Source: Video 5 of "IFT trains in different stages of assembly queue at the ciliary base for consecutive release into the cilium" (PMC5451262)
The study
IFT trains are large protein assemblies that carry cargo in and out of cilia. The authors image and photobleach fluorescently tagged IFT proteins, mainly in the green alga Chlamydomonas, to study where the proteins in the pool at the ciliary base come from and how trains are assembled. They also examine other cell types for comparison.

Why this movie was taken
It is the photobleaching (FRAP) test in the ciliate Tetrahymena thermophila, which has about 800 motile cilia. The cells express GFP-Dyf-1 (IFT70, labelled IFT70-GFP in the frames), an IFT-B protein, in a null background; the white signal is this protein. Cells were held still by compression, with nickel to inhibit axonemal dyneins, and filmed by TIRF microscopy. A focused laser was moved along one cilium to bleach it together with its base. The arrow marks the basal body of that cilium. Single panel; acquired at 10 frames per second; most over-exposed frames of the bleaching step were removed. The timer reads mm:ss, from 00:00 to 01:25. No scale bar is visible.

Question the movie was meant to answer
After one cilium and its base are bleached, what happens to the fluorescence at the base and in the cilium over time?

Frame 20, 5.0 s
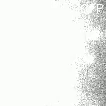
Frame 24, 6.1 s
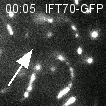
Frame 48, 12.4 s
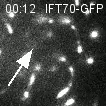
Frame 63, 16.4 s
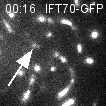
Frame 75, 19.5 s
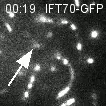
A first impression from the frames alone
The upper cilium's 'stationary' end cluster backs up after the bleach, from beyond the target's line to a position on it. Before bleaching, a bright hook projects past the target shaft and holds its place. At 6.1 s the surviving cluster sits at the far end of that hook. By about 20 s it has moved back along the upper cilium by more than its own length and then stays near the target's line. The isolated bright spot just beyond the junction hardly moves, so stage drift does not explain it. The notes treat this cluster as fixed. It could be slow retrograde movement of a whole tip accumulation, withdrawal or bending of the ciliary end, shortening, or release of a mechanical contact after the laser pulse.

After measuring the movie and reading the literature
Ciliary tip cluster shifts back, then out again
A bright patch of transport protein at the end of one Tetrahymena cilium shifts back by three to four pixels about ten seconds after a neighbouring cilium is bleached and later moves out and back again; slight movement of the cell or cilium is the likeliest cause, but this was not proved.

The cause is not established. No axoneme or membrane marker, mock bleach or second Tetrahymena movie exists, and one test of my preferred reading failed: over the whole movie, field-wide change does not predict movement of the cluster (r 0.06, p 0.41).

What is seen concerns one cluster, in one cilium of one cell. The bright IFT70-GFP patch ends at y 53.5 px before the bleach, 52.9 just after it and 49.4 by frames 81-100, while two of two isolated spots hold their y position. The displacement is therefore real and not stage drift. It is not a steady retreat: most of it is a 3 px step in frames 58-67, ten seconds after the laser. It is not permanent: the edge returns to 52.7 by frames 195-207 and falls back to 49.2 later. It is smaller than the cluster's length. Before the step the cluster also lengthened towards the base, its proximal edge moving 2.6 px against 1 px at the distal edge, as arriving trains merged.

The likeliest cause, at 0.55, is that the cilium's end shifted on the glass as the pressed cell or the cilium moved. The step lies within a second of the largest sharpening of the basal dots, and two of four measured ciliary ends retract across it. In the step both edges of the cluster move. The later outward movement follows a spell of blur in the distal parts of several cilia, and half of it comes before the next train arrives.

The counts limit this. The step begins two to four frames before the dots sharpen. Only two of the six largest field changes, and two of the six largest dot changes, have a cluster shift above 1 px; at frame 86 a large jump moved it by 0.08 px. At frame 186 the cluster moved out while the upper-left end moved in. Two of four ends did not respond to the step.

Redistribution of material within a fixed tip is the main rival (0.20). Motor-driven movement of the whole cluster (0.10) is disfavoured because the step, 1.2 px/s, is slower than eight of eight fitted anterograde tracks, 1.8-10.2 px/s; no retrograde track was measured. Shortening is refuted by the return. A laser effect is unlikely but untested.

Fig. 4D shows the cluster at two positions without comment. The paper notes cell movement and lost focus in its Chlamydomonas recordings. What is left as new is the time course in one cilium, which carries little weight. One caution: after about 17 s this cluster often lies on the target's tip line, so signal there could be mistaken for recovery.

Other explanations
1. Redistribution of IFT material in a fixed tip (trains merge, material leaves distally): 0.20. For: proximal growth before the step; trains reach the cluster through the movie; the second half of the outward move follows a train's arrival around frame 188. Against: both edges move in the step, and half of the outward move comes before that train arrives.

2. Slow motor-driven movement of the whole accumulation on a fixed axoneme: 0.10. For: axial, baseward, slow and reversible, and not tied to most field-wide events. Against: mean step speed 1.2 px/s (peak 1.4) is below all 8 of 8 anterograde tracks fitted, 1.8-10.2 px/s, median about 3.7; several fits are loose, and the slowest (1.84) is close. No retrograde train was cleanly measured, so there is no direct retrograde comparison.

3. Laser effect or released contact: 0.05. Against: the position is nearly unchanged just after the bleach and the step is 10 s later. Untested: no mock bleach.

4. Lasting shortening: under 0.02; refuted by the return to 52.7 px.

5. Rigid drift: refuted for the step by 2 of 2 spots.

Remaining about 0.08: unidentified, including active residual beating despite nickel.

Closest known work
Nearest: PMC5451262 (source, opened). Same cell in Fig. 4D, displacement visible but not discussed; left as new are only the time course, the reversal and the delay, in one cilium.
PMC5662288 (opened, passages): trains accumulate and remodel at the Chlamydomonas tip, first departure after about 3 s, retrograde 3 µm/s. Same: tip accumulation. Differs: no slow reversible shift of the whole accumulation in the passages read.
PMC3679542 (opened, passages): paused, surface-coupled trains pull Chlamydomonas over glass. Same: movement relative to the glass during IFT imaging. Differs: organism; a link to paused trains was not tested here.
PMC6682161 (opened, passages): TIRF of GFP-DYF1 in Tetrahymena. Same: reporter and method. Differs: no tip displacement in the passages read.
PMC12517402 (opened, passages): tips of beating cilia tracked in held Tetrahymena. Same: tips move while the cell is held. Differs: active beating, no IFT label.

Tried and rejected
Rigid drift: rejected for the step. Splice at the step: the duplicate test flags frame 1 only, large jumps only at the bleach, timer continuous. General coupling of cluster shift to field-wide change: tested, came out against (r 0.06, p 0.41). Coupling to basal-dot jumps: weak, r 0.25, with 2 of 6 events over 1 px. My earlier statements that the step coincides exactly with the focus jump, that the cluster simply translates, and that trains run at about 5 px/s were too strong and are withdrawn. Shaft position as a bending test: contaminated by trains. Lower-right phase correlation: confounded by trains. Video 4 ends: unreliable. Lower-left tip edge: noisy. Six searches returned no title or abstract describing this displacement.

